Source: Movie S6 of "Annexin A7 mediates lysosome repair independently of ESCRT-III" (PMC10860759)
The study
The authors damage lysosomes in cultured human cancer cells with LLOMe, a compound converted to a membrane-damaging form inside endolysosomes, and ask whether the calcium- and phospholipid-binding protein Annexin A7 (ANXA7) takes part in the response and how it relates to other repair and disposal pathways.

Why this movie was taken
It is the vehicle-pretreated condition (culture medium, 30 min) of an experiment that also used the autophagy inhibitor 3-MA. Live MCF7 breast carcinoma cells stably express EGFP-LC3 (green, a marker of autophagosomes) and transiently express ANXA7-mRFP (red). LLOMe (5 mM) was added after the first frame. Spinning-disk confocal, single merged panel; the frame interval varies, from one to six frames per minute. The printed clock runs from 0.00 to 21.67 min. Scale bar 20 µm. Identification rests on file number, scale bar and frame timing; no condition is printed.

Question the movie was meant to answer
How are ANXA7 and LC3 distributed in the cells over time after LLOMe is added, and how do the two distributions relate?

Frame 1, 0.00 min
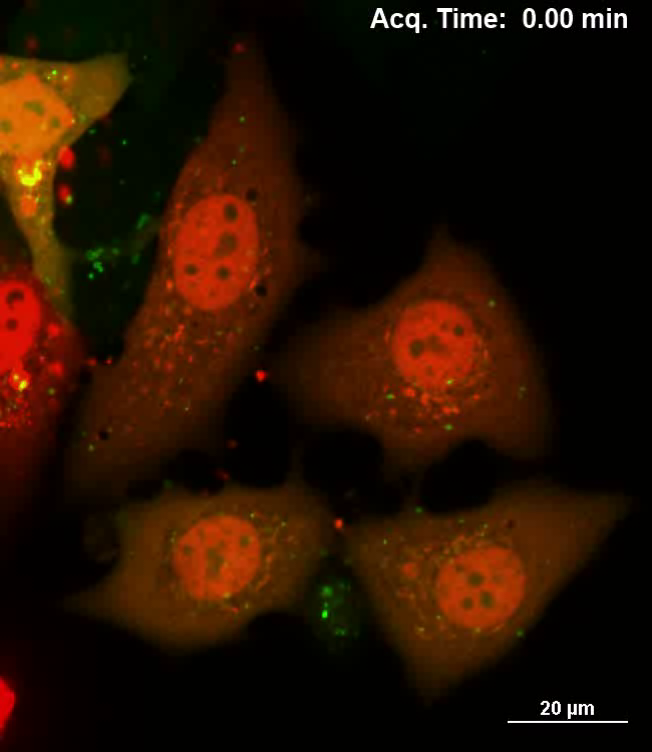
These breast carcinoma cells are at rest just before injury, with both reporters still mostly soluble. ANXA7-mRFP fills the cytoplasm and is at least twice as bright in the nucleus, sparing the nucleoli. The annexin normally stays soluble until local calcium rises and lets it bind acidic phospholipids. It also marks specks and short streaks around the nucleus, where endolysosomes commonly gather. These may be membrane-bound ANXA7 or mRFP built up in lysosomes, but overexpressed ANXA7-RFP is also known to form perinuclear aggregates that do not respond to injury (PMC6491720), so I would not count them as a response.

EGFP-LC3 is largely diffuse with scattered small puncta, consistent with low basal autophagy. Acid quenches EGFP, so LC3 inside working lysosomes would be under-counted. The dim cells showing LC3 puncta but little ANXA7 probably escaped the transient transfection. The brightly expressing cell at the upper left already holds clumps carrying both signals, so overlap there cannot be credited to LLOMe. The elongated cell contains three round vacuoles that exclude both proteins, one beside the nucleus's upper end, one by its lower edge and one in the cell's tail.

LLOMe will next enter endolysosomes, where cathepsin C is known to convert it into membrane-damaging polymers. Leaking calcium could then draw ANXA7 to the injured membrane for repair, while LC3 can be attached later, either on autophagosomes engulfing the lysosome or directly on its membrane. The movie tests whether the two proteins gather at the same sites, and in what order.

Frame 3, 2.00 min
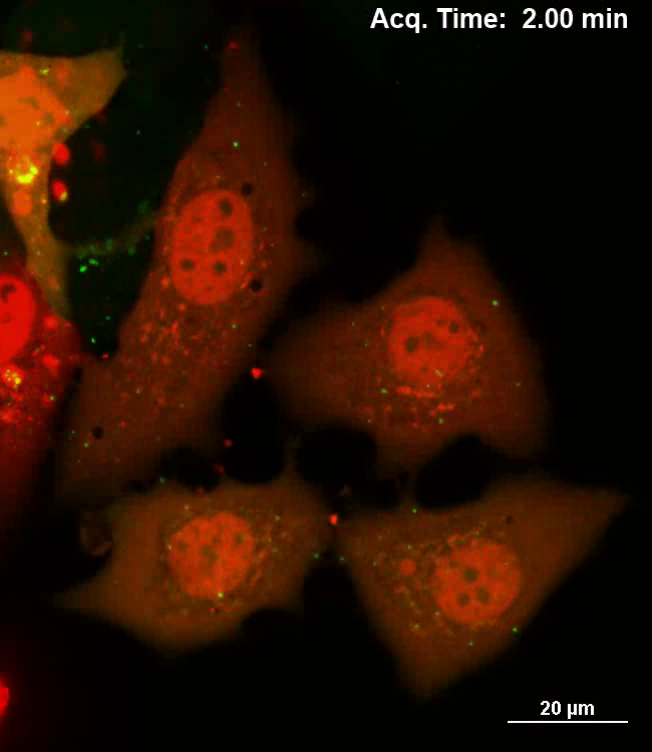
Two minutes after LLOMe addition, neither reporter shows a clear response. ANXA7-mRFP still fills the cytoplasm and nucleus, and its perinuclear specks keep much the same number and arrangement, with no new rings or bright foci. The cells probably have not yet released enough calcium from their lysosomes to pull the annexin onto membranes. LLOMe must first enter endolysosomes and be polymerised by cathepsin C, so a lag is expected, although without a leakage reporter early damage cannot be excluded.

LC3 puncta remain sparse and mostly separate from the ANXA7 specks. Those in the dim, ANXA7-poor cell change position and number from frame to frame, which fits ordinary vesicle traffic or a slight focus shift better than new autophagosome formation. The overlapping clumps in the bright cell persist from before treatment.

The small LC3-positive body between the two lower cells is gone by the first minute; it was probably a loosely attached cell or fragment displaced when LLOMe was added, rather than a lysosomal response.

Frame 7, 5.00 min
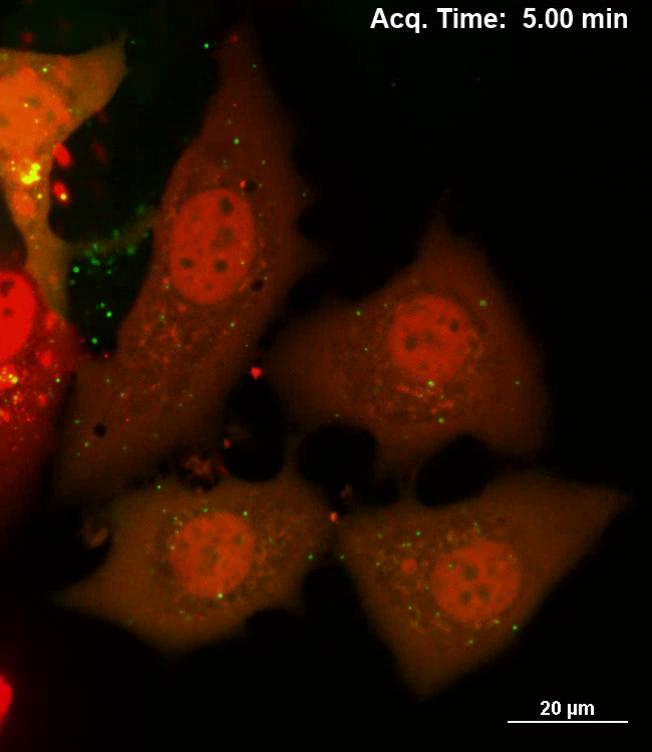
The first visible sign of injury is a single ANXA7-mRFP focus that appears against the wall of the vacuole beside the upper end of the elongated cell's nucleus. It is absent at 2 min, bright at 3 min and stays there. Calcium leaking at that spot may have drawn the annexin onto a membrane, although a preformed speck moving up to the vacuole would look the same. A weak EGFP-LC3 signal joins it only at about 4.5 to 5 min, so ANXA7 leads LC3 at this site.

Elsewhere LC3 changes slightly. Its puncta become brighter in the ANXA7-poor cell from about 3 to 4 min and a little more numerous in the two lower cells, with no clear rise yet in the elongated or right-hand cell. This may be early LC3 attachment to membranes, or EGFP already inside leaking lysosomes regaining fluorescence as they lose acidity. Vesicle movement or focus may contribute to so small a change.

Most ANXA7 remains soluble in cytoplasm and nucleus. The older perinuclear specks fade, most clearly in the elongated and right-hand cells. If they are lysosomal mRFP, some may be escaping through damaged membranes, but defocus or bleaching could also explain this, since nuclear signal dims slightly too. No general recruitment of the annexin has begun.

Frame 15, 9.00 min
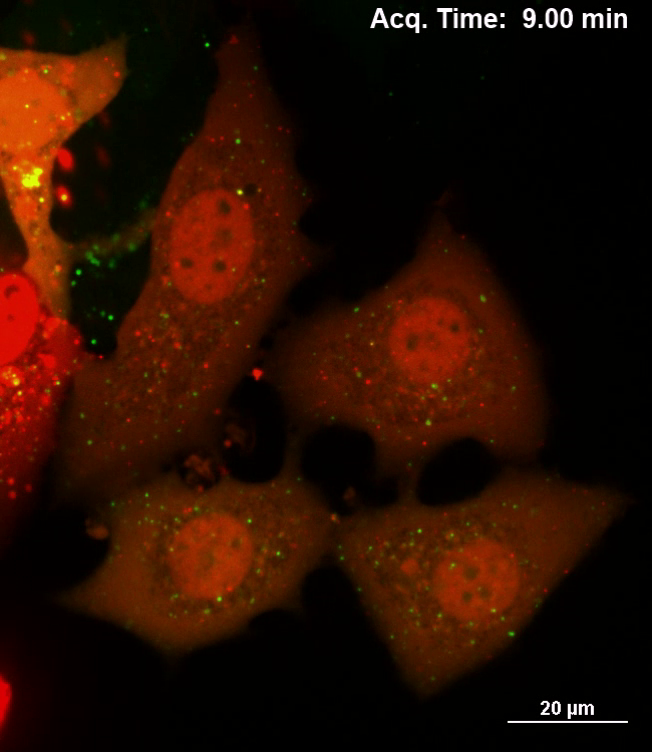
ANXA7 now begins to leave its soluble pool more widely. One or two isolated ANXA7-mRFP puncta show at 5 to 6 min, and from about 7 to 8 min many small ones appear in the elongated and right-hand cells, even toward the cell edges, where there were few specks before. The short perinuclear streaks in the right-hand cell meanwhile give way to rounder dots. Calcium leaking from injured endolysosomes is probably driving the annexin onto their membranes, though most ANXA7 stays diffuse and no rings are resolved.

LC3 responds strongly over the same minutes: distinct puncta roughly double in all four well-spread cells. Most remain separate from the new ANXA7 foci, suggesting different vesicles or different stages of damage.

Two of the elongated cell's three vacuoles lose their dark interior. The one by the nucleus's lower edge goes between 5.0 and 5.5 min, and the one in the tail fades over about 5.5 to 7.5 min. Their membranes may have become leaky enough for cytosolic protein to enter, or they may have collapsed or left the focal plane. The third vacuole stays dark, so a general focus change is not enough.

The focus on that third vacuole keeps its ANXA7 while its LC3 signal climbs steeply until about 8 min. LC3 is probably arriving at a site ANXA7 already occupied, but EGFP regaining fluorescence as an acidic lumen neutralises would look similar.

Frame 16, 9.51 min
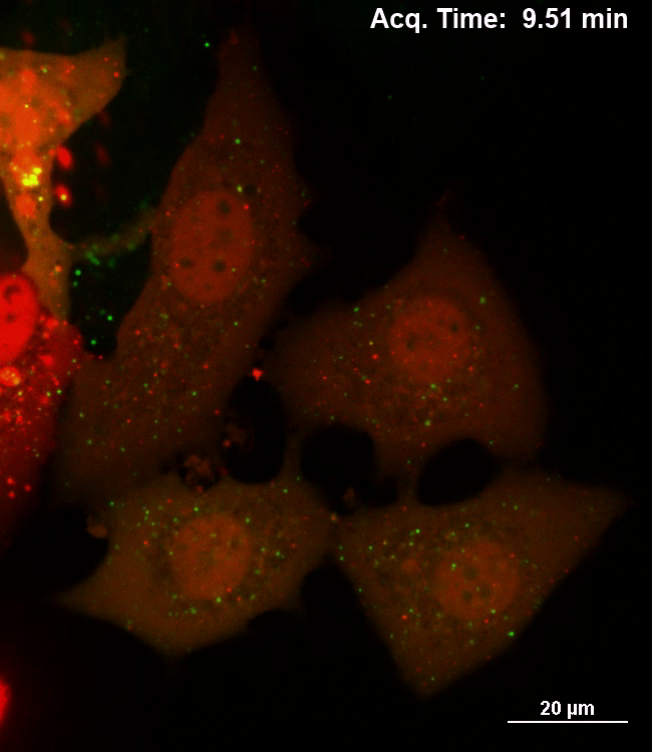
No new membrane recruitment of ANXA7 can be read from this half minute. Diffuse ANXA7-mRFP falls abruptly by about 30 percent in cytoplasm and nuclei of all four well-spread cells, but diffuse EGFP-LC3 falls at the same moment by roughly 15 to 20 percent. LC3 does not bind membranes through calcium as annexins do, and the step coincides with the switch from two to six frames per minute, so a change in acquisition or focus is the likely cause, not translocation. The small ANXA7 puncta persist without gaining enough to account for the loss.

The bright upper-left cell seems to become mottled, with ANXA7-rich patches in its nucleus region and narrow neck. Its signal was at the display limit before the step, so the dimming has probably unmasked structure already there. Its dual-positive clumps were there before LLOMe.

Against the dimmer background, a few ANXA7 foci stand out over the right-hand cell's nucleus, probably on vesicles above or below it. LC3 puncta show no large further rise and remain mostly separate from ANXA7. The focus beside the elongated cell's vacuole still carries both, but LC3 now dominates.

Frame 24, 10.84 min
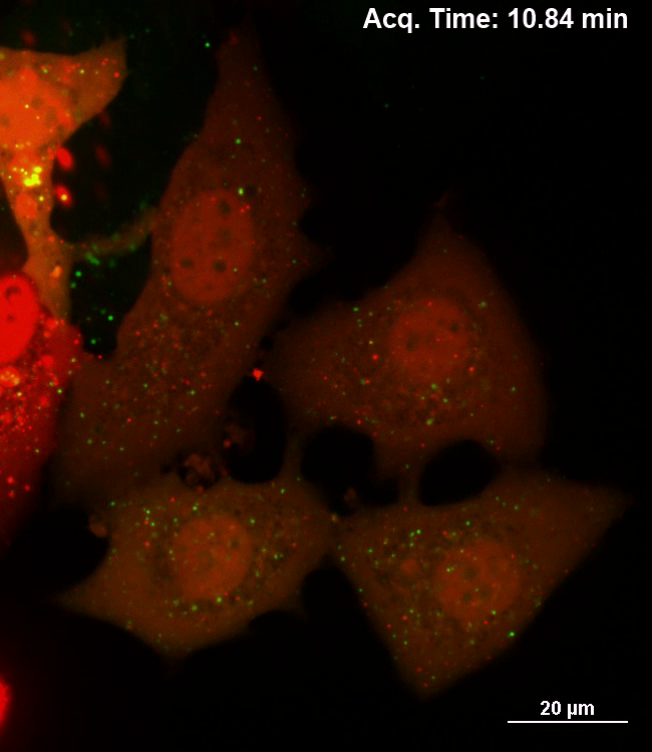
ANXA7 collects on a few more small vesicles. Fine ANXA7-mRFP puncta increase by roughly a quarter in the elongated cell's cytoplasm below the nucleus, small foci gather at its nuclear edge, and the strongly expressing cell at the left edge becomes slightly more granular. In the right-hand cell a bright ANXA7 focus without matching LC3 appears at the lower edge of the nucleus by about 10.3 min and stays. Ongoing calcium leakage from injured endolysosomes probably recruits the annexin, but no rings are resolved and the gains are modest.

Diffuse ANXA7 recovers by about a tenth within 40 seconds of the earlier dimming and then holds. That quick partial recovery, without any loss of puncta, fits a focus or acquisition step better than protein moving to membranes and back. The patches in the upper-left cell become harder to see as its brightness returns, so they are poor evidence for membrane binding.

LC3 puncta change little overall and still lie mostly apart from ANXA7. The focus beside the elongated cell's vacuole is the exception: its EGFP-LC3 signal brightens from about 10.2 min while its ANXA7 weakens. That fits continued LC3 attachment, or loss of luminal acidity, at a site the annexin is leaving.

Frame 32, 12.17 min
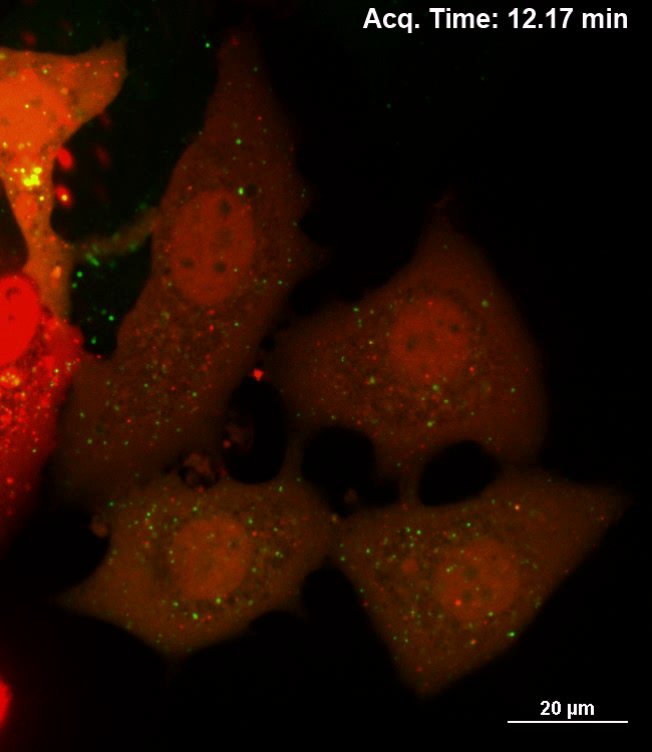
LC3 is now the protein still gaining. EGFP-LC3 puncta increase by about a third around the nucleus of the lower left cell and by about a fifth in the right-hand cell, with a smaller rise in the lower right one. More membranes are probably being conjugated to LC3, or more lysosomes are losing the acidity that hides EGFP. Most of these puncta still lack ANXA7.

ANXA7-mRFP shows little net recruitment: in the well-spread cells its puncta stay near their earlier number. One clear event is in the lower right cell, where an ANXA7 focus appears over the nucleus at about 11.5 min, doubles in brightness by 12.17 min and persists. It is probably a vesicle lying above or below the nucleus that has begun to bind the annexin, or one moving into the optical section. In contrast, older foci over the right-hand cell's nucleus are fading. Individual vesicles therefore seem to acquire and lose ANXA7 at different times.

The strongly expressing cell at the left edge brightens diffusely by about 15 percent, without a matching gain in puncta; it may be thickening or moving within the focal plane. Diffuse ANXA7 in the other cells stays nearly constant.

The focus beside the elongated cell's vacuole is now mainly LC3-positive, its ANXA7 having faded over the past few minutes.

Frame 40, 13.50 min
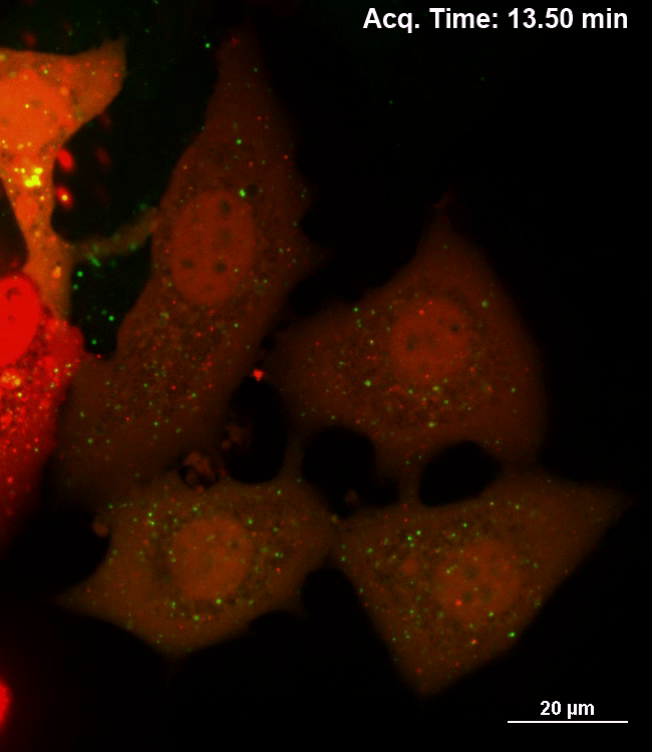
The lysosomal response has slowed to a plateau in both proteins. ANXA7-mRFP adds only isolated foci: two or three small puncta appear in the upper arm of the elongated cell from about 12.7 min and remain. Foci already present over the nuclei of the right-hand and lower right cells persist but dim gradually. The separate bright spot at the right-hand nucleus's lower edge has now lasted more than three minutes, which suggests annexin held on a membrane rather than a vesicle passing through the focal plane. Diffuse ANXA7 barely changes, so most of the protein stays soluble. Either few further vesicles are leaking enough calcium to bind the annexin, or repair is balancing new damage; these reporters cannot separate the two.

EGFP-LC3 puncta show no net rise. Many brighter ones, including those in the ANXA7-poor cell, hold nearly the same positions, and most still lack ANXA7. Their separation is therefore lasting, not a product of vesicles moving between exposures. The LC3-rich focus beside the vacuole persists but looks elongated or double, perhaps two adjoining vesicles, which makes its earlier overlap with ANXA7 weaker evidence for both proteins on one membrane.

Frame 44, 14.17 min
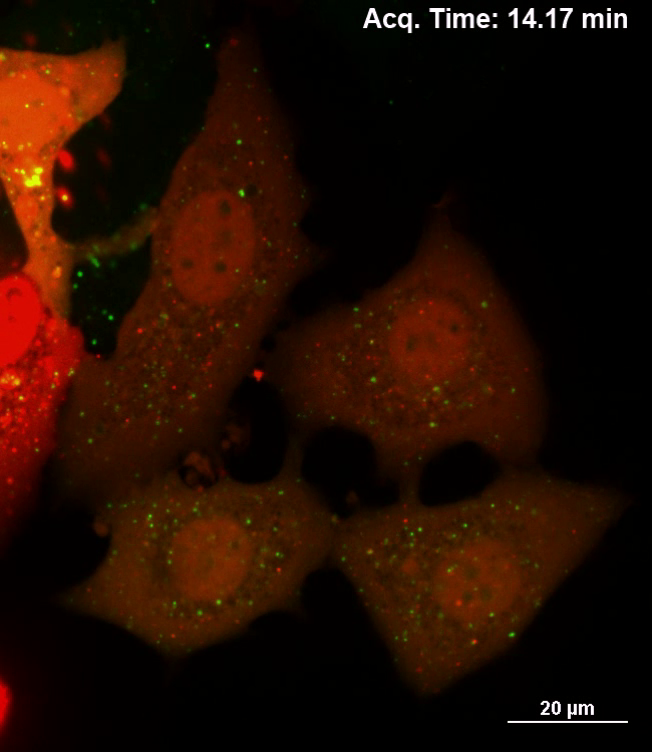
The lysosomal response stays at its plateau, and individual ANXA7 foci gain or lose signal over minutes rather than flickering. The ANXA7-mRFP foci over the right-hand cell's nucleus and at its lower edge are all still present. The bright one over the lower right nucleus has weakened by roughly a quarter since it was brightest. Meanwhile a new, fainter ANXA7 focus appears beside that same nucleus at about 14.0 min. Gradual fading could mean annexin release after a membrane reseals, slow drift out of the optical section, or bleaching; diffuse ANXA7 is nearly unchanged, so bleaching alone is unlikely.

Below the elongated cell's nucleus, a small body about 1 µm across carries an ANXA7 focus with a weak LC3 signal against it, so the two proteins lie at or beside the same vesicle there.

There is no sign of wider membrane recruitment. EGFP-LC3 puncta largely hold their number and positions, and most still lack ANXA7. The LC3-rich focus beside the vacuole persists as adjoining spots.

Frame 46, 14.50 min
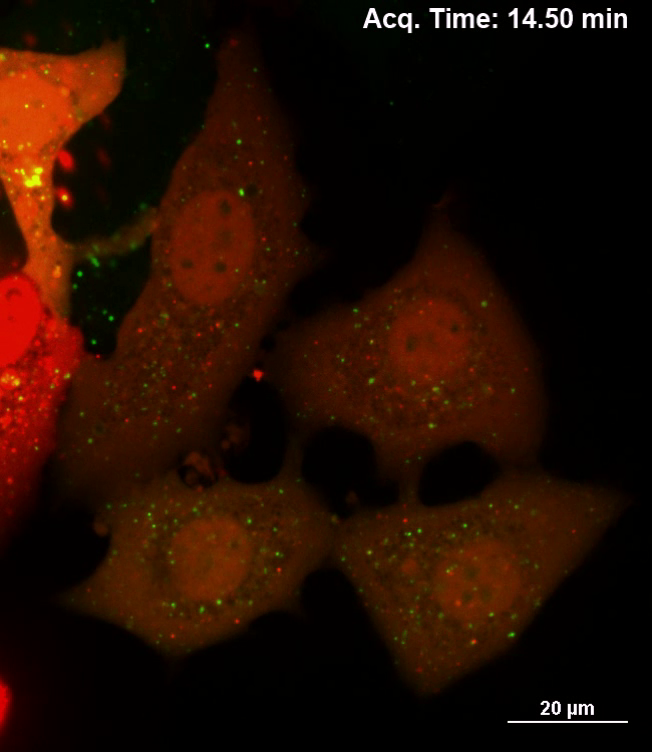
Two ANXA7 foci start to strengthen while the rest of the response stays level. The small body below the elongated cell's nucleus, already weakly LC3-positive, gains ANXA7-mRFP by 14.50 min, and so does the recent focus beside the lower right cell's nucleus. Both may be endolysosomes beginning to leak enough calcium to hold the annexin, though 20 seconds is too short to exclude movement into focus. Diffuse ANXA7 dips across the whole field in one exposure and returns in the next, so that is an imaging flicker, not release or rebinding. EGFP-LC3 puncta hold their number and remain largely apart from ANXA7, and the LC3-rich spots beside the elongated cell's vacuole persist.

LC3 also marks larger rounded bodies about 2 µm across in the elongated cell, built up gradually before this interval. Two lie where the dark vacuoles were lost at about 5 to 7 min. In the cell's tail LC3 forms a faint ring, and by the nucleus's lower edge it forms a haze with a few attached puncta. Neither gathers clear ANXA7. LC3 has probably been attached to the membrane of these former vacuoles, or autophagosomes have gathered around them. A third hazy body lies just below the nucleus.

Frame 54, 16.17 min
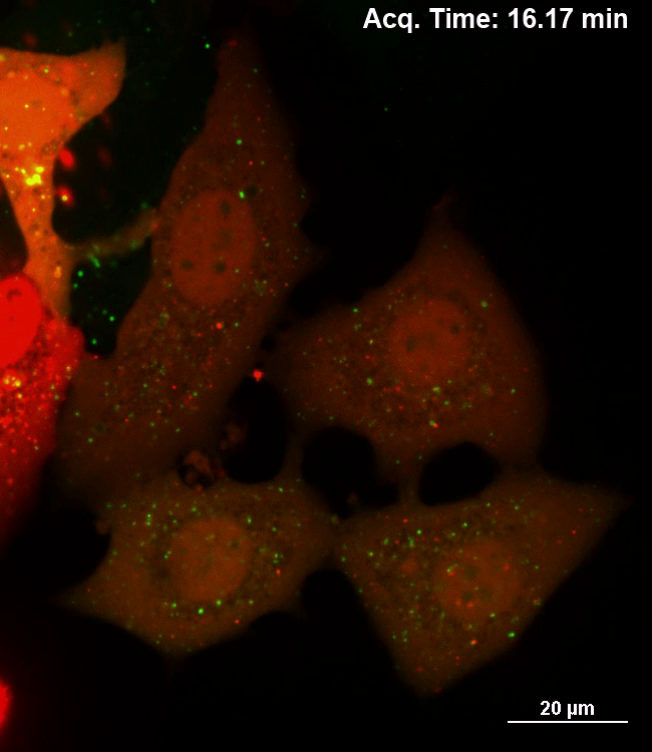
The lysosomal response stays at its plateau, with one localised exception. Just below the elongated cell's nucleus, the small body that began gaining ANXA7-mRFP at about 14.5 min brightens steadily, roughly 1.5-fold over the interval. Its weak EGFP-LC3 signal increases only slightly at first and then stays level. The smooth rise at a fixed position makes it a good candidate for annexin accumulating on a membrane. One endolysosome may have begun leaking enough calcium to recruit ANXA7 late, after it had acquired some LC3, but several vesicles clustering together would look similar.

Other foci move the opposite way: those at the right-hand cell's nuclear edge and over the lower right nucleus keep fading, while two fainter ones beside the lower right nucleus strengthen. Each vesicle seems to hold ANXA7 for several minutes on its own schedule. Diffuse cytoplasmic ANXA7 barely changes, so recruitment still draws on a small share of the protein.

The LC3-rich spots beside the elongated cell's vacuole persist without regaining clear ANXA7 signal, and the LC3 haze and ring on the two former vacuoles remain. ANXA7 can therefore rise at a site where LC3 is weak and steady, which argues against the two arriving as one unit.

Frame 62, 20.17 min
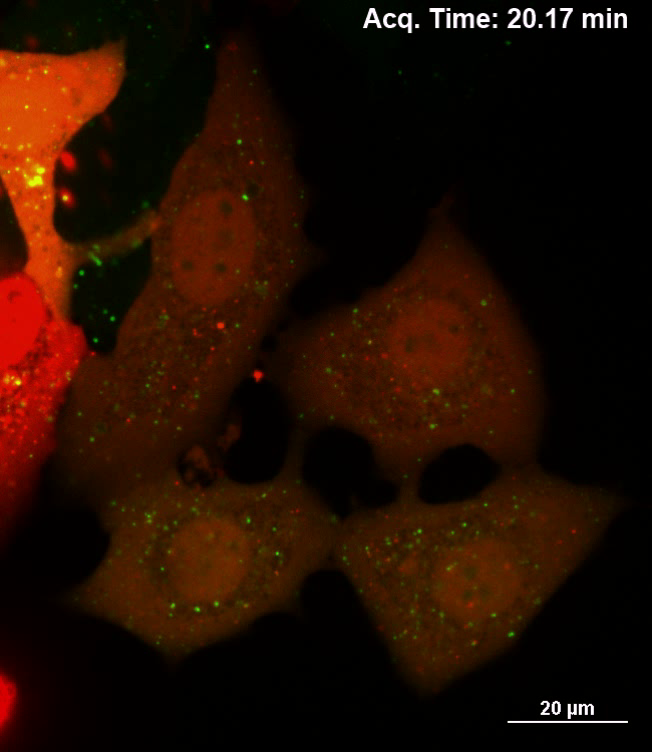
ANXA7 recruitment continues in one small territory while it wanes elsewhere. Below the elongated cell's nucleus, the bright ANXA7-mRFP focus persists to 20.17 min, now more than five minutes, and from about 18 min fine ANXA7 puncta become clearer around it. Its duration argues against a vesicle merely passing through the optical section. The annexin is probably held on a group of leaking or clustering endolysosomes, though mRFP accumulated inside them could look similar. The main focus keeps its weak EGFP-LC3 signal without a build-up.

In the four well-spread cells together, ANXA7 puncta lose some of their contrast. The long-lived foci at the right-hand and over the lower right nuclei fade away by about 18 to 20 min. Diffuse cytoplasmic ANXA7 hardly falls, so bleaching alone is a weak explanation; release after membrane repair and slow focus drift both remain possible. The nuclei continue to dim slightly relative to the cytoplasm. The brightly expressing upper-left cell instead grows brighter, perhaps as it thickens into the focal plane.

LC3 puncta keep their overall number, and those in the ANXA7-poor cell and beside the elongated cell's vacuole barely move. LC3 still outlines the former vacuole in that cell's tail as a ring and marks the hazy body at its nuclear edge. Away from the bright cells, the two markers therefore remain largely on different structures.

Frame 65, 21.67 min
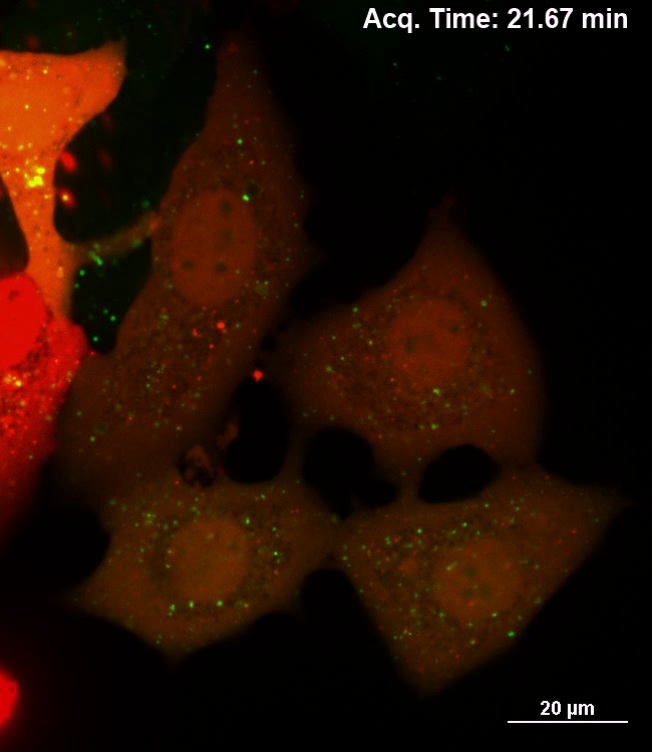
ANXA7 keeps gathering in the same small territory below the elongated cell's nucleus, while elsewhere its puncta continue to lose contrast slightly. The main ANXA7-mRFP focus has now lasted about seven minutes, and the smaller puncta around it sharpen slightly. The main focus still carries only weak EGFP-LC3, and the small ANXA7 puncta beside it carry almost none. A group of injured endolysosomes probably holds the annexin, although vesicle clustering remains possible. A few faint ANXA7 puncta also become clearer in that cell's upper arm, too weakly to call a new wave.

LC3 puncta largely keep their number and positions, including the bright spots beside the vacuole, and diffuse ANXA7 barely changes. LC3 therefore outlasts many of the ANXA7 foci seen earlier, as expected if annexin binding depends on a passing calcium leak while LC3 stays covalently attached to lipid.

By the end of the movie, ANXA7 and LC3 mark largely different structures in the moderately expressing cells, and most ANXA7 is still soluble. They may mark different vesicles or different stages of damage; without lysosome or leakage markers, the movie cannot show whether ANXA7 repairs membranes independently of autophagy.

